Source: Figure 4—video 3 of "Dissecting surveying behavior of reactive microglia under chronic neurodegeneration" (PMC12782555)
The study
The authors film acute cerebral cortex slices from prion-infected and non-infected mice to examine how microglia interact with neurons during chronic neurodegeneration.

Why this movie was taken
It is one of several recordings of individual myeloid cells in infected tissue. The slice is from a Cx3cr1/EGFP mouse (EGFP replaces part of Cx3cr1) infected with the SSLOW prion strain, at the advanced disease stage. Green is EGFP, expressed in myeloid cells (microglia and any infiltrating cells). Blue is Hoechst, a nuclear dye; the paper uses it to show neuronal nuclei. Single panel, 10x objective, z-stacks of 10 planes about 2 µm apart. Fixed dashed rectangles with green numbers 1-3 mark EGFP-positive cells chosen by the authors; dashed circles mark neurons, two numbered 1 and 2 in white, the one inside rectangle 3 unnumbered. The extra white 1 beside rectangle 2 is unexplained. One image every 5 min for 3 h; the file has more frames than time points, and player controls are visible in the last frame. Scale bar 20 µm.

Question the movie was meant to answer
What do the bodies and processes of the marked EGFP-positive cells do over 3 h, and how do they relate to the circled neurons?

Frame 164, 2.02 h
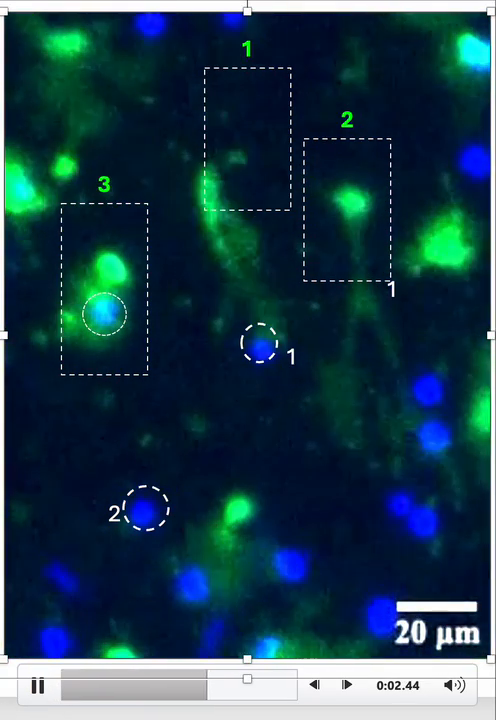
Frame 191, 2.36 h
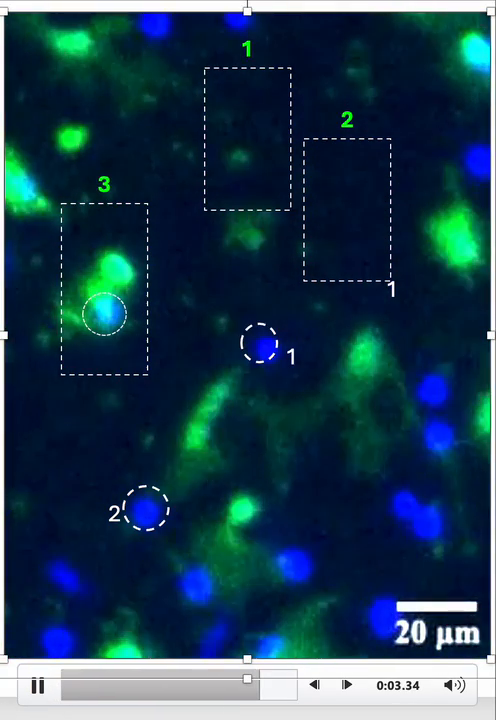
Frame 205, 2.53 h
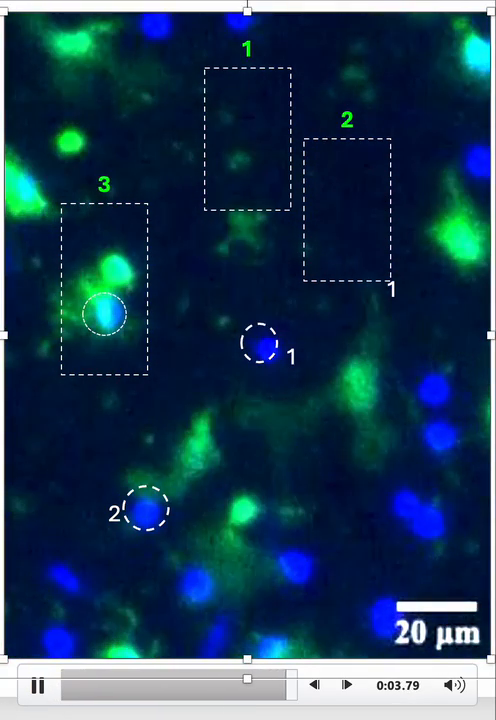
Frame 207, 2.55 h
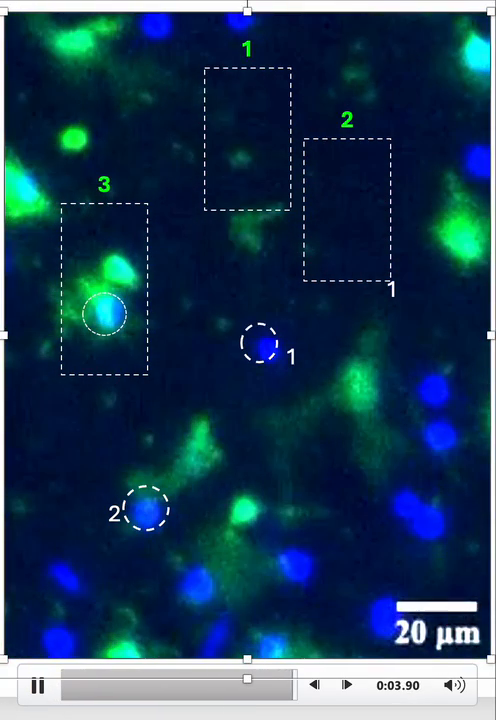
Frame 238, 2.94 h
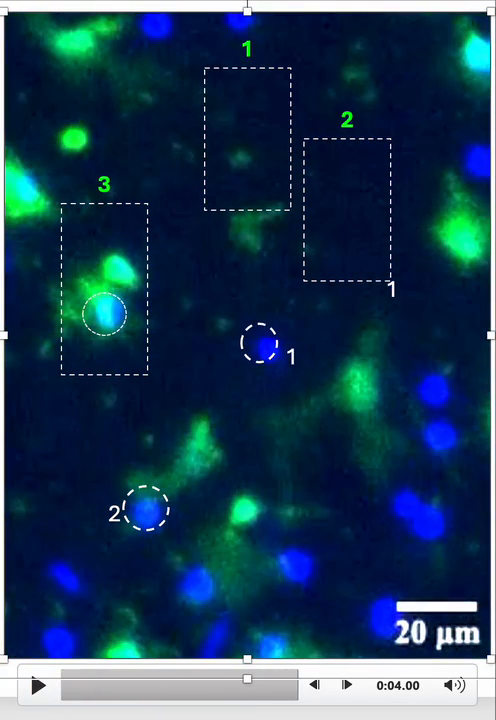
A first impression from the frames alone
A migrating cell 1 may leave behind a motile EGFP-positive fragment with no visible nucleus. As cell 1's body leaves, an EGFP-positive patch roughly 10 µm wide stays on its old track, with a smaller speck inside the rectangle. The patch does not fade like inert debris. It changes outline and puts out and draws in short projections until playback ends. No Hoechst-stained nucleus is visible in it, although neighbouring nuclei are well stained by then. Cell 1 could therefore have shed a cytoplasmic fragment that still remodels its edge, which would mean fast migration costs these cells cytoplasm and leaves membrane near neurons. A process of another cell, out of the stack, is the main alternative.

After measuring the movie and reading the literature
Green patch stays after a microglial cell leaves
In one of five departures watched, a green patch about 11 micrometres wide stayed on the path of a moving brain immune cell and kept changing shape for 40 minutes, but the film cannot show whether it is a shed piece, a still-attached tail, or part of another cell.

The tests that would prove shedding, a nucleus in the patch and a thread above or below it, cannot be run on this flattened film, and the recurrence test went against it: 1 of 5 departures left a lasting patch.

In infected cortex, EGFP-positive cell 1 pushes out a broad fan-shaped process and then pulls its body along it. Was part of that fan torn off alive?

The patch is real. Only frames 90-207 of this screen recording are live, so the last 36 cited frames add nothing. From about 140 min a patch of 74-106 µm² remains on the track. Its signal shows no steady decline over 40 min. Its outline keeps changing: adjacent images correlate at 0.79, against 0.92-0.98 for still puncta, while moving processes score as low. Inert debris fits poorly.

Two supports for the first reading fail. The speck was not dropped by the departing cell; it is followed back to the first live time points and drifts with a neighbouring punctum. The missing nucleus tells little: cell 1's own body shows no distinct Hoechst nucleus, and another bright cell-sized EGFP object has even less blue.

The origin is open. The patch sits where cell 1's fan and side lobe had been. EGFP in soma plus fan before the move matches cell plus patch just after it, the patch being about a fifth, though sums fall later. A faint streak links patch and body for one to three time points, then sinks to noise. This fits a severed piece or a thinly tethered tail. But dim EGFP lay at the same spot in the first 10 min, soma-less patches occur elsewhere, and a second cell's process overlapping the fan would give the same sums.

Cell 2 in this movie left nothing. In sampled frames of three infected movies, tails retracted or faded. The healthy slice showed no migrating somata to compare.

Figure 4d shows the patch, unmarked, at 2 h 25 and 2 h 35; its legends do not mention it. The nearest paper I opened describes motile anuclear neutrophil cytoplasts; migrasomes are known from abstracts. Ten searches found no matching microglial case.

Verdict: a motile remnant on the track of one cell is seen. Origin from cell 1 is about even odds, true detachment about 25%. A nucleus, a mechanism, a cost to the cell and any effect on neurons are untested. Raw z-stacks would settle most of this.

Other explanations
1. Process of another EGFP cell at a different depth, about 38%. For: 10 planes at a 2 µm step through 10x; other EGFP patches without a visible soma in the field, e.g. (116,78), (353,75), (305,616); dim EGFP at the same spot at tp0-2; shape change is normal for a process; 4 of 5 departures left nothing. Against: the spot is nearly dark at tp4-8 and fills as the fan grows; no thread to another cell is visible, though it could be out of plane.
2. Whole second cell with a weak or hidden nucleus, about 3%. The blue channel cannot exclude it.
3. Inert debris, about 4%. Against: adjacent correlation 0.79 against 0.92-0.98 for still puncta.
4. Focus or compression artefact, about 5%. For: display and focus shift early in the movie. Against: neighbouring puncta are stable at tp29-36.
For the speck alone: a pre-existing, tissue-anchored punctum, about 85%, perhaps autofluorescent (blue/green 0.40-0.47; inferred).

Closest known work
Nearest opened: PMC13419584 (passages, preprint): anuclear neutrophil cytoplasts that are motile in lung vessels, and it cites earlier motile cytoplasts. Same: moving cytoplasm without a visible nucleus. Differs: neutrophils, a nuclear dye that labels the nucleated cells, and anuclear whole cell bodies rather than a piece left on a track. What would be left as new: the same in a microglial cell in brain tissue, unproven here.
PMC12782555 (opened, source): same event pictured, not discussed.
PMC13365027 (opened in passages, same group, aged mice): mobile microglia, similar method; no retained fragments in the passages returned.
PMC9592609 (opened in passages): microglial debris cleared by astrocytes. Differs: debris of dead microglia.
PMC11473597, PMC9023195 (not opened, abstracts): migrasomes on retraction fibres behind migrating cells. Same: material left on the track. Differs: vesicles on fibres, not an 11 µm lobed patch.
PMC4552846 (not opened, abstract): cut anucleate cell fragments bleb vigorously. Differs: artificial cutting.

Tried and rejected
1. Speck as a dropping: rejected, trackable from tp2-4 and drifting with the tissue.
2. Blue channel as a nucleus test: rejected, cell 1's own nucleus is not separable from its green signal.
3. EGFP budget as proof of shedding: rejected, it fits an overlapping second process equally well, and sums fall after tp31.
4. First stationary-object comparison crashed on edge objects, rerun.
5. Some tracked 'puncta' were printed annotations (p59, p114, p45b, possibly p89), ignored; fixed annotations also give the 1.00 correlations in a check.
6. Blue drift registration was not relied on: probably held by fixed graphics.
7. Frames 207-243 as evidence of motion: rejected, frozen.
8. Small EGFP spots near neuron 3 in video 5 were looked at and left unresolved; not counted as repeats.

